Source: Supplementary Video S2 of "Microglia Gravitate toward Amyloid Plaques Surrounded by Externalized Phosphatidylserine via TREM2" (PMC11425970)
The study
The authors use human iPSC-derived microglia, alone or with iPSC-derived neurons or brain organoids, and Alzheimer's model mice, to ask how the lipid phosphatidylserine (PtdSer) and the receptor TREM2 relate to microglial handling of amyloid-beta (Aβ).

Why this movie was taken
It is the basic uptake assay in microglia cultured alone (APOE3 line). Cells received 2 µM oligomeric Aβ tagged with pHrodo, a dye that brightens in acidic compartments; after 30 min, just before filming, PtdSer (1 µg/ml) was added in the PtdSer+ condition. Grey is transmitted light; yellow is pHrodo-Aβ. The title card reads "PtdSer- vs PtdSer+". Later frames have two panels side by side; from the title order, left is probably PtdSer- and right PtdSer+, but the final frame carries no labels. The methods give 6 h of recording; no clock or scale bar is visible in the frames supplied, and the frame interval is not stated. The file opens with a title card over an image.

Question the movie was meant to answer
Does adding PtdSer change how microglia take up Aβ over time, and if so how?

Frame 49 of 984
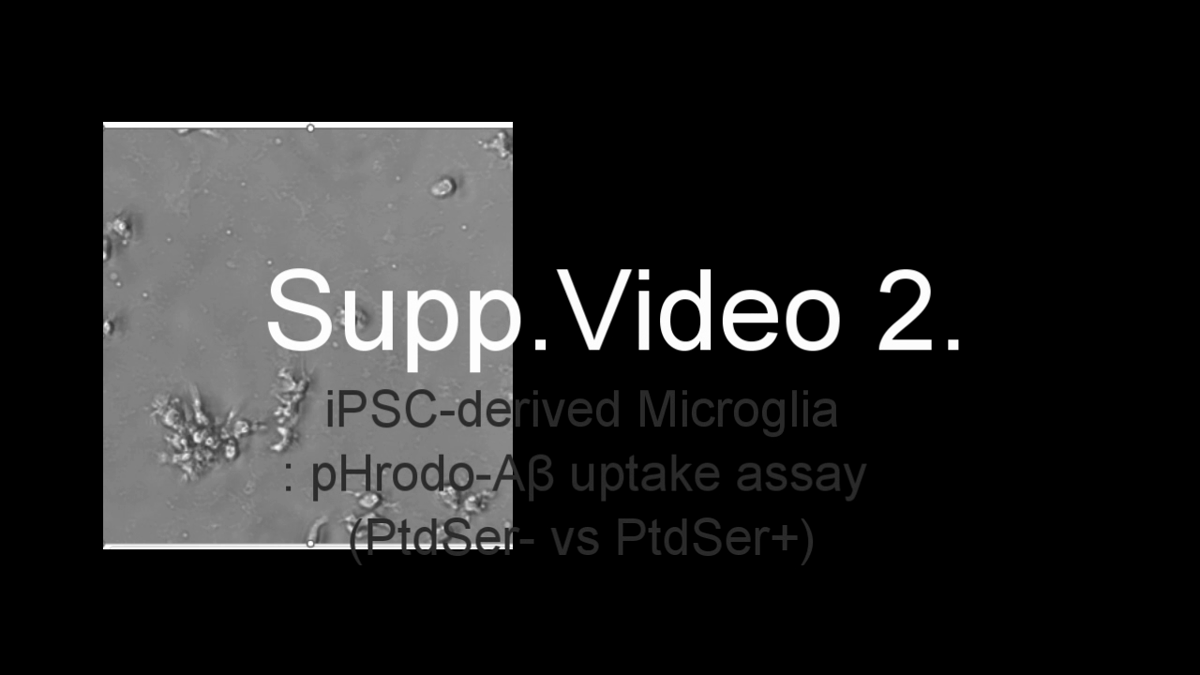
These are human iPSC-derived microglia, the brain's resident phagocytes, cultured without neurons, so any Aβ clearance must be their own. Microglia generally bind Aβ oligomers through several surface receptors, TREM2 among them, internalise them, and pass them through endosomes that acidify and fuse with lysosomes. pHrodo brightens along that route, so its signal reports Aβ that has been taken up and acidified; a change could reflect uptake, acidification or degradation. PtdSer, normally held on the inner leaflet of the plasma membrane, becomes an "eat-me" signal when exposed on dying cells or damaged synapses, and TREM2 can bind it. Added PtdSer might therefore stimulate engulfment, perhaps by bridging Aβ to the cells, or compete with Aβ for receptors.

In the single field behind the title, the microglia sit mostly in clusters, with short processes projecting from the largest one, while a few rounded cells lie alone on open substrate. The projections suggest cells able to probe their surroundings, though a still cannot show motility. No pHrodo-Aβ signal is evident, which fits little acidified cargo at the outset, despite the 30 min already spent with Aβ. The image could equally be transmitted light only, and its condition is unlabelled, so it is a provisional baseline.

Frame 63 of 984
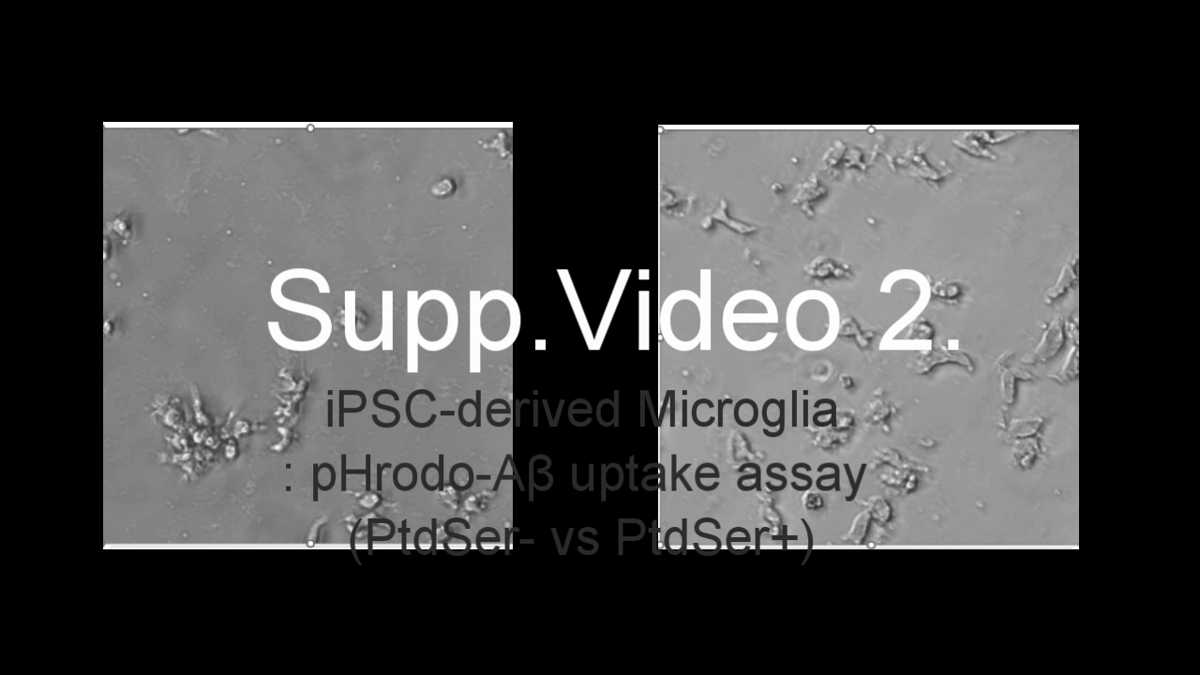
The microglia have not visibly changed. The first field is identical to before, and a second culture, probably the PtdSer+ one by title order, now appears beside it, making the earlier field probably the PtdSer- baseline.

The two populations already differ before any pHrodo-Aβ signal is evident in either. In the second field the microglia are more numerous and more dispersed, many of them flattened or drawn out into elongated, branched shapes, whereas those in the first are mostly piled into clusters. Spreading reflects adhesion and actin-driven protrusion, and it exposes more membrane to soluble Aβ. PtdSer was added only just before filming, so uneven plating is probably the simpler explanation, though a fast response to the lipid cannot be excluded.

This matters for the assay: more cells, with more accessible surface, could raise total pHrodo signal without any change in uptake machinery, so signal per cell will be the fairer comparison.

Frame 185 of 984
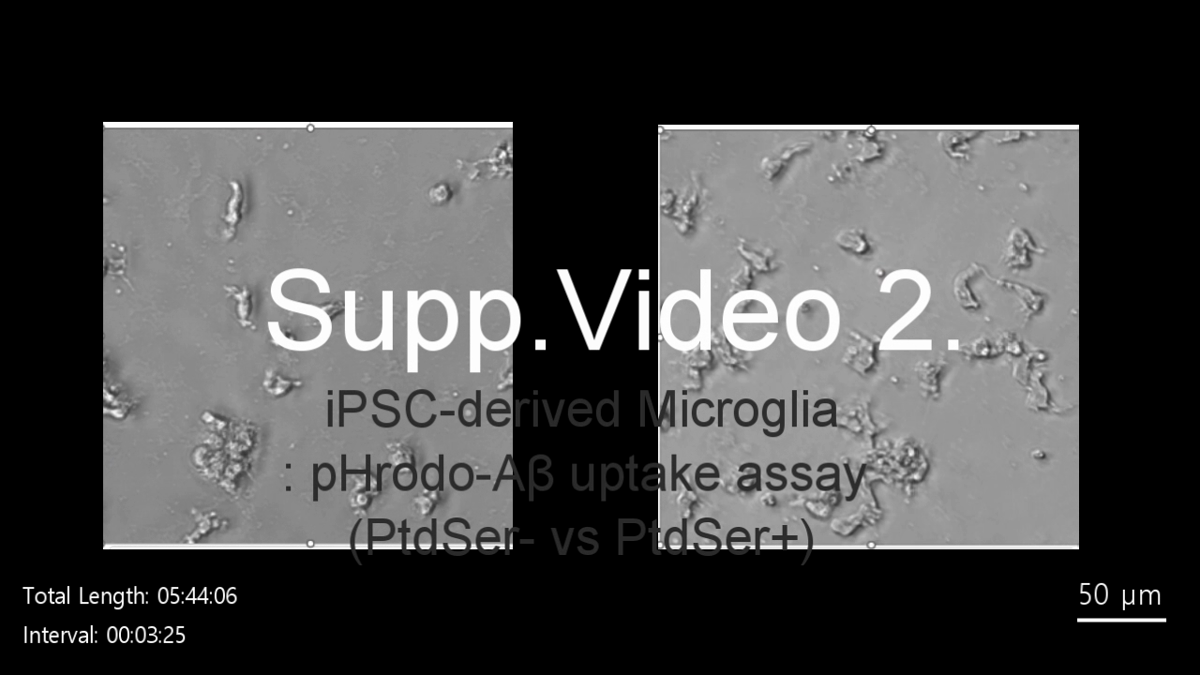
The microglia in both cultures are crawling and remodelling, so the motility that the first stills could only hint at is real. In the probable PtdSer- field, the largest cluster extends processes until it touches the neighbouring group. It then tightens into a compact mass, briefly linked by a long thin process to a cell nearby, while single cells move over open substrate. In the probable PtdSer+ field, scattered cells change shape and some gather into a new cluster. Actin protrusion followed by actomyosin contraction and cell-cell adhesion probably drives this.

Clustering is therefore a changing state in both conditions, so the earlier contrast of piled versus dispersed cells should not be read as fixed or as a PtdSer effect.

No cell shows pHrodo-Aβ signal in either field. The recording interval is 3 min 25 s and the fields have stepped through about a dozen images, so this is roughly 40 to 45 min into the recording. One tiny free particle in the probable PtdSer+ field carries a trace of colour, which hints that fluorescence is already displayed and that the cells really hold little acidified cargo so far. Uptake cannot yet be compared.

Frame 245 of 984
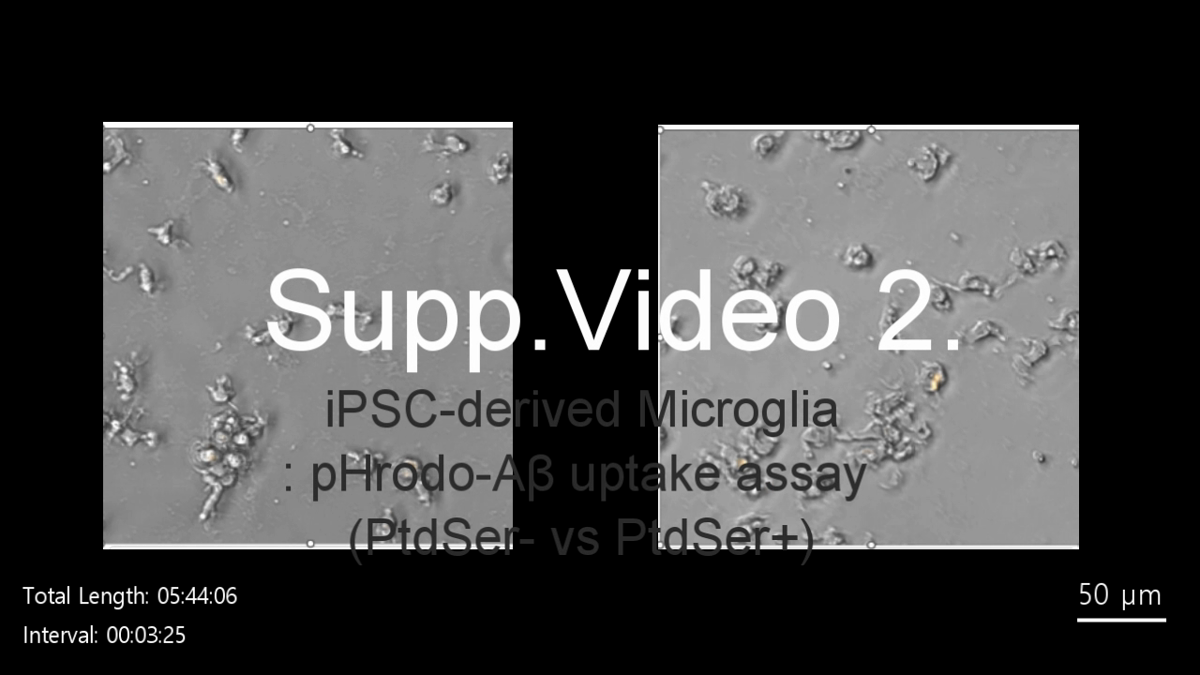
The microglia now hold acidified Aβ: the first pHrodo-Aβ signal appears in cells of both cultures a little over an hour into the recording, so uptake does not require added PtdSer if the left field is indeed PtdSer-. In that field, faint spots lie in an elongated single cell and within the large cluster. In the probable PtdSer+ field, the strongest signal fills one side of a rounded cell beside the cluster, with weaker spots in another group and in the cluster itself. Such compact patches fit cargo gathered in late endosomes or lysosomes rather than Aβ coating the surface. Only a few cells are positive in either field, too few to show a PtdSer effect. The variation probably reflects differences in Aβ binding or acidification among cells.

The cells keep remodelling: the PtdSer+ cluster loosens into a ragged, branching group, and several elongated neighbours end up rounded.

The onset is a ramp rather than a switch. A trace is already present in a few cells of both fields one image, about 3.5 min, before this one, and the cells move no more than usual between the two. That fits cargo crossing the detection limit as compartments acidify and fill.

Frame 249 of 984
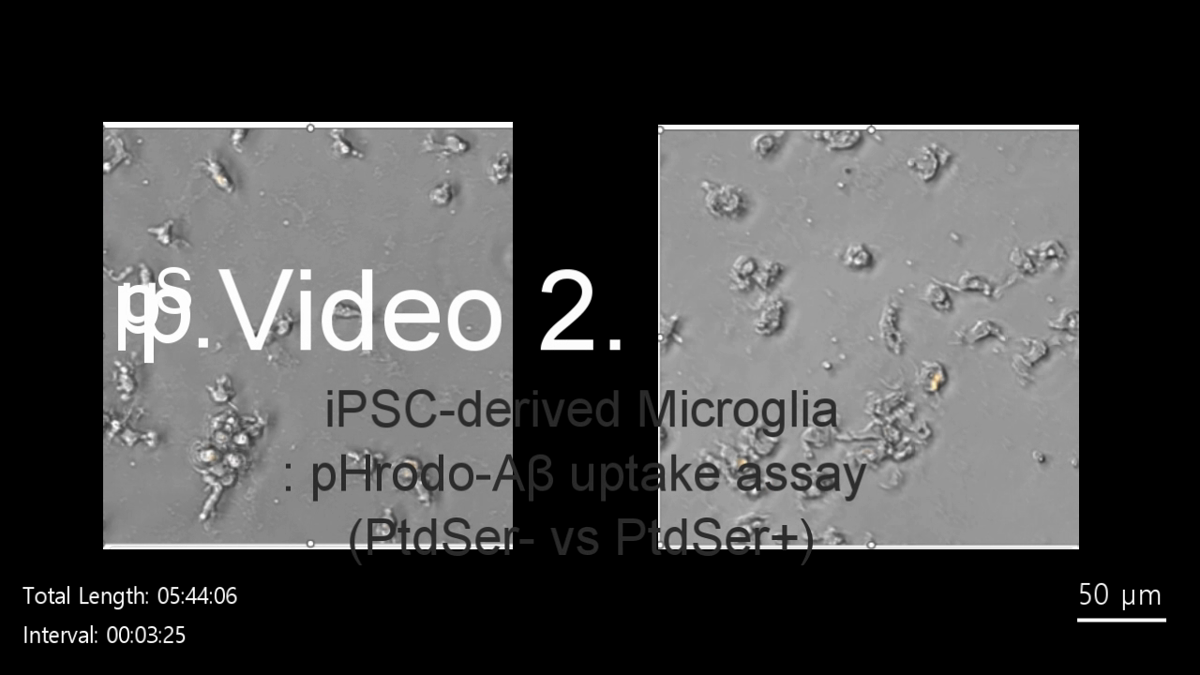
The microglia did not visibly change: cell outlines and pHrodo-Aβ spots are the same in both cultures, so these frames probably show a single time point and say nothing about the rate of uptake. The stated run of 5 h 44 min at 3 min 25 s intervals gives only about 100 time points, so one image could easily be held across several movie frames.

As the title slides off, it uncovers more of the probable PtdSer+ population, including a small group of ruffled cells and an elongated neighbour, none with evident pHrodo-Aβ signal. This strengthens the view that acidified Aβ is still confined to a minority of cells, with the rounded cell beside the cluster the brightest. The dark cells may have bound or internalised Aβ that has not yet acidified enough to be detected, or taken up very little. A PtdSer effect still cannot be judged.

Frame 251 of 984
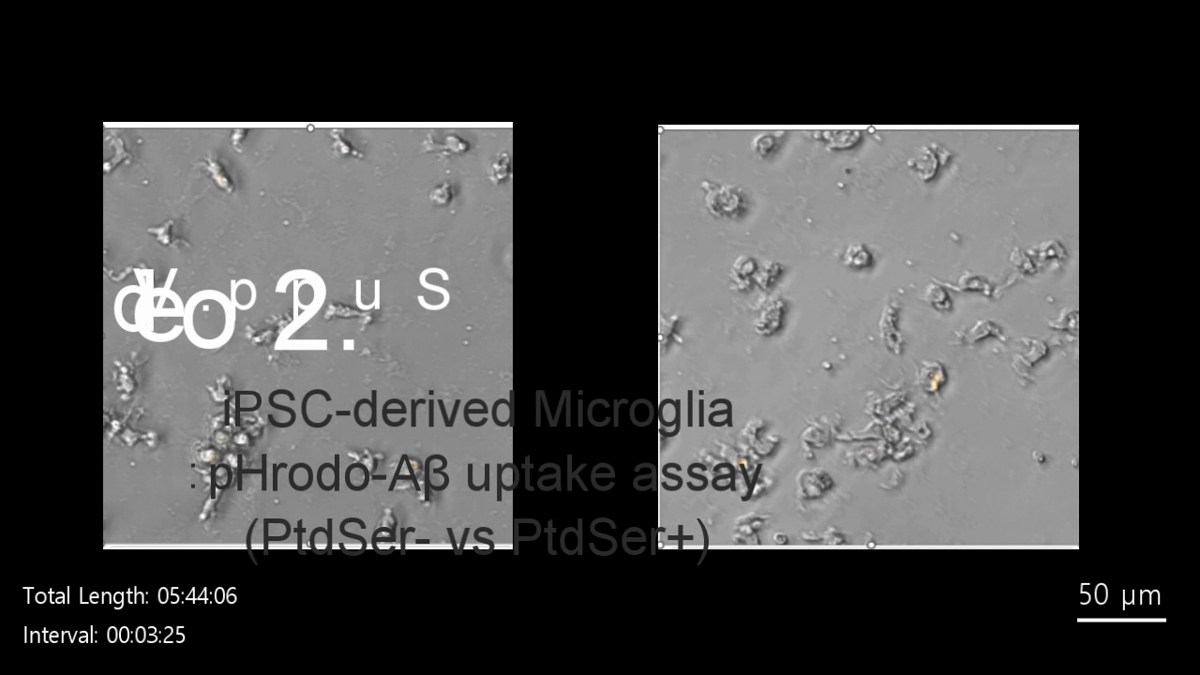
The microglia did not visibly change: cell shapes and pHrodo-Aβ spots match the previous frame in both cultures, so this is probably still the same held time point and adds nothing about uptake rate.

The moving title does allow a fuller count of which cells carry acidified Aβ. In the probable PtdSer- field, a faint spot also lies in a cell of a small group away from the large cluster. It was already there in the previous frame, so the earlier list of an elongated cell and the cluster was incomplete. Elongated cells near the middle of that field show no evident signal, nor does a ruffled cell near the cluster in the probable PtdSer+ field. Detectable cargo therefore occurs in both clustered and more isolated cells, which suggests that clustering is not required for uptake. The brightest single cell remains in the PtdSer+ field, but one cell cannot establish a PtdSer effect.

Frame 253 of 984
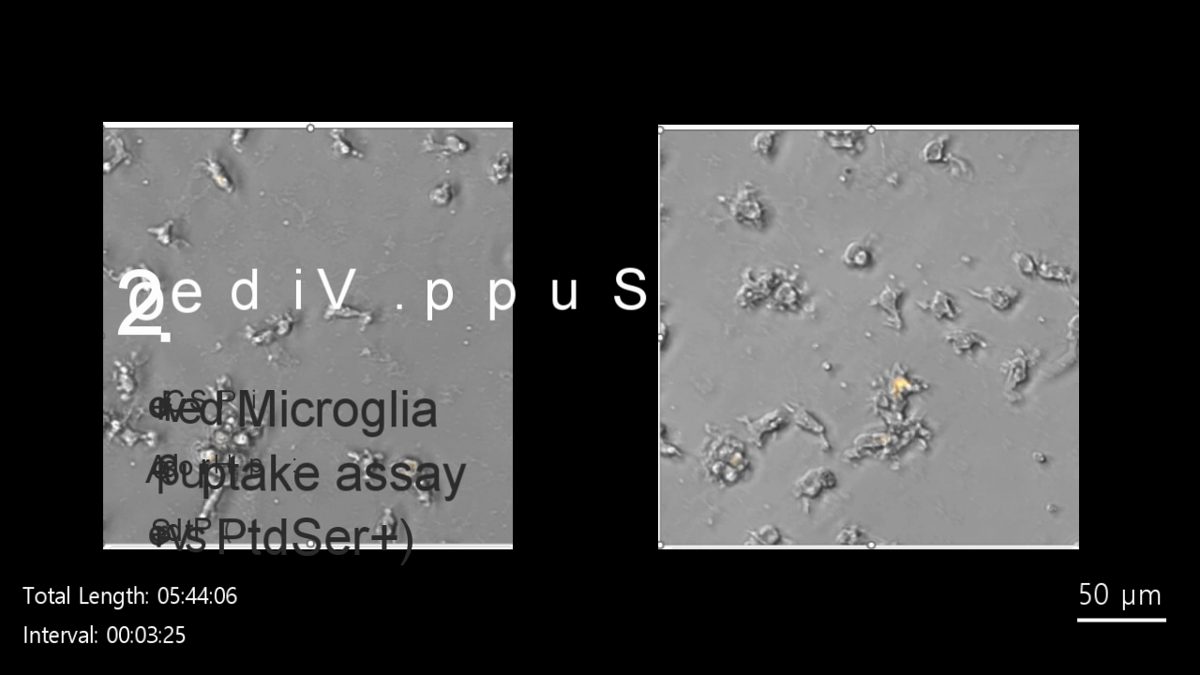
The microglia in the probable PtdSer+ field now hold more visible acidified Aβ while continuing to rearrange. The brightest pHrodo-Aβ patch lies in a ragged cell touching the central cluster. This is probably the rounded cell that lay beside the cluster before, moved about 20 µm in one 3.5 min interval and joined to it, though the step prevents certain tracking. A fainter spot within the cluster has strengthened, and another persists in a nearby group that has tightened into a round mass. Continued delivery of Aβ to acidic endosomes and lysosomes would explain this, but cells carrying cargo into view or focus could contribute.

Two other groups have merged, and one rounded cell has put out a broad process, so cells with cargo and cells without it both remain motile.

The probable PtdSer- cells are unchanged because their image is still held. Both fields advance at the same pace, with this one refreshing a fraction of a recording interval to about one interval behind. The single step seen here in the PtdSer+ field is therefore not a fair comparison, and one brighter cell is not yet a PtdSer effect.

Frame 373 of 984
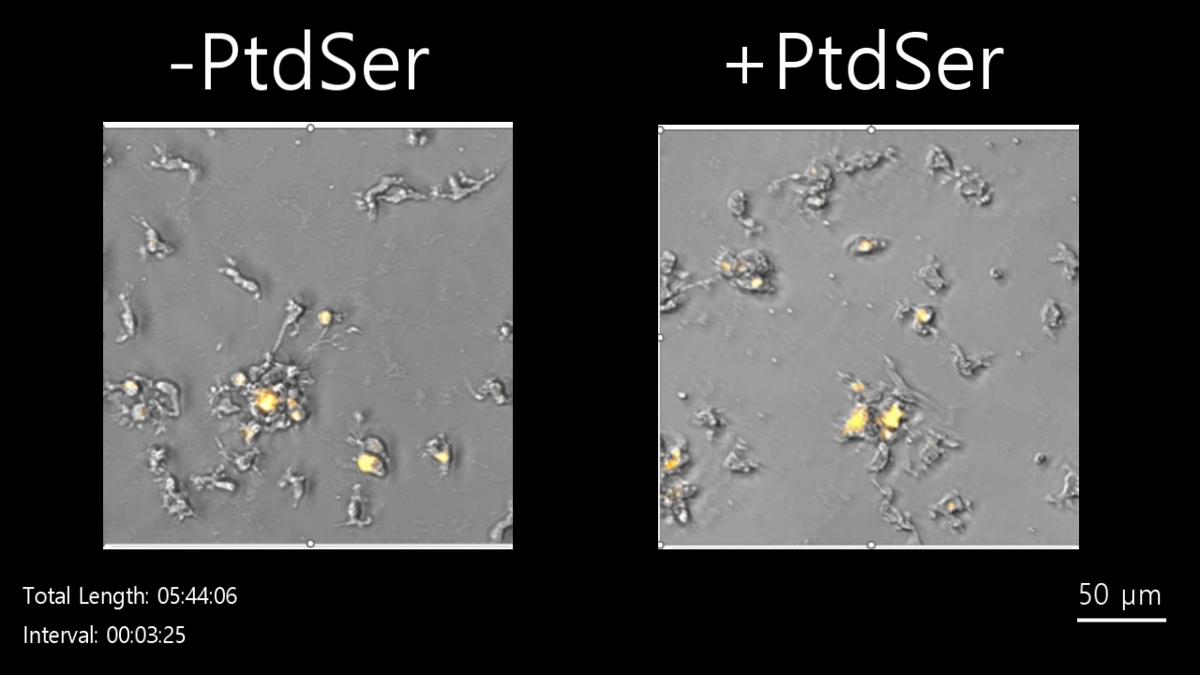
Microglia in both cultures steadily build up acidified Aβ, and the labels now confirm the -PtdSer and +PtdSer fields. In the +PtdSer field, the central group develops large, intense pHrodo-Aβ patches first, then more single cells and another group become positive. The -PtdSer cells gain signal more gradually, in the core of the large cluster and in a few cells nearby. Repeated uptake, with vesicles fusing and concentrating cargo in late endosomes or lysosomes, probably produces these growing patches; acidification must be outpacing any loss of signal.

PtdSer may hasten the early rise. The bright area is about twofold to 1.7-fold larger in the +PtdSer field for most of this interval, a lead of roughly 10 to 20 min, which is more than the one-interval offset between the fields. By now, about 2 h into the recording, it has narrowed to about 1.3-fold. The lead rests mainly on one group, and somewhat more cells in view may add to it.

Many elongated cells stay dark in both fields, so spread, mobile cells are not necessarily the best loaded. The -PtdSer cluster sends out long arms, then rounds up again around its bright core. Loaded cells may gather there, or neighbours may engulf Aβ-laden dying cells; neither is resolved.

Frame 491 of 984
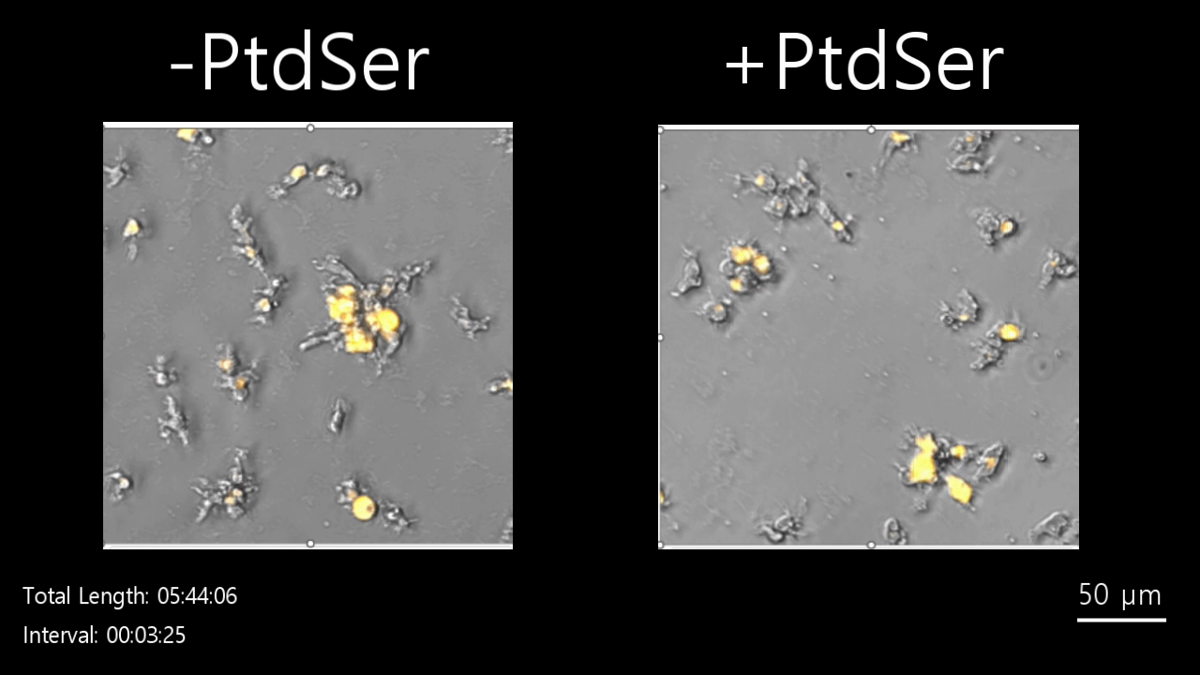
The microglia keep accumulating acidified Aβ in both cultures, and the -PtdSer cells have now caught up with the early +PtdSer lead and slightly passed it. The large -PtdSer cluster travels roughly 70 µm, extending long arms and then drawing in. On the way, a brightly loaded cell on its flank makes contact and is incorporated, and a second appears to follow. Its several intense pHrodo-Aβ patches therefore partly reflect the gathering of loaded cells, as suggested earlier, as well as continued uptake.

In the +PtdSer field, the main cluster also migrates, and its bright area grows more modestly, by a little over half, perhaps because its brightest parts approach display saturation or because uptake is partly balanced by degradation. Another group gains several patches, while a loaded group near the field edge largely disappears, probably by crawling out.

Small spots now mark many formerly dark cells in both cultures, so loading was delayed in them rather than absent. One loaded -PtdSer cell, which had been crawling and stretching, rounds up, stops and fills with signal until it is a smooth sphere about 14 µm across, with neighbours touching it. That is the size of a whole cell, so the sphere is probably a rounded, heavily loaded microglia rather than one vesicle.

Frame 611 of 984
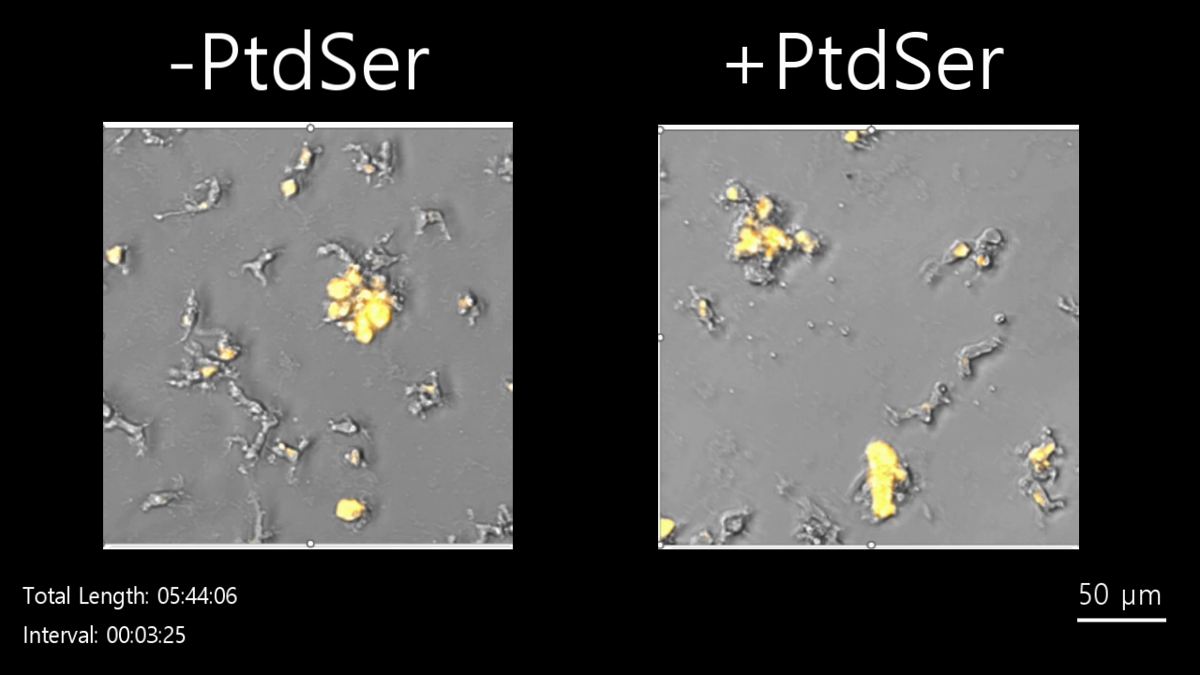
The microglia keep adding acidified Aβ while gathering loaded cells. Total bright area still rises in both fields, by roughly a fifth to a half, which gathering alone would not produce, so uptake and acidification must continue. In the +PtdSer field, a brightly loaded single cell crawls to the upper group and joins it, neighbouring cells draw in too, and that group swells into a tight mass with many pHrodo-Aβ patches. The main +PtdSer cluster sheds weakly labelled cells, while its separate bright bodies draw together into one continuous column. Actomyosin contraction and adhesion probably pack the loaded cells, although fusion or engulfment among them cannot be excluded.

The -PtdSer cluster again extends long arms, then compacts around its bright lobes. Outside the clusters, most motile cells in both cultures hold only small spots. The two fields stay close in total signal for most of this interval.

The smooth -PtdSer sphere is left alone as its companions depart, then becomes lumpy and barely moves. That is consistent with a whole rounded cell packed with Aβ, perhaps overloaded or dying, although no death marker tests that.

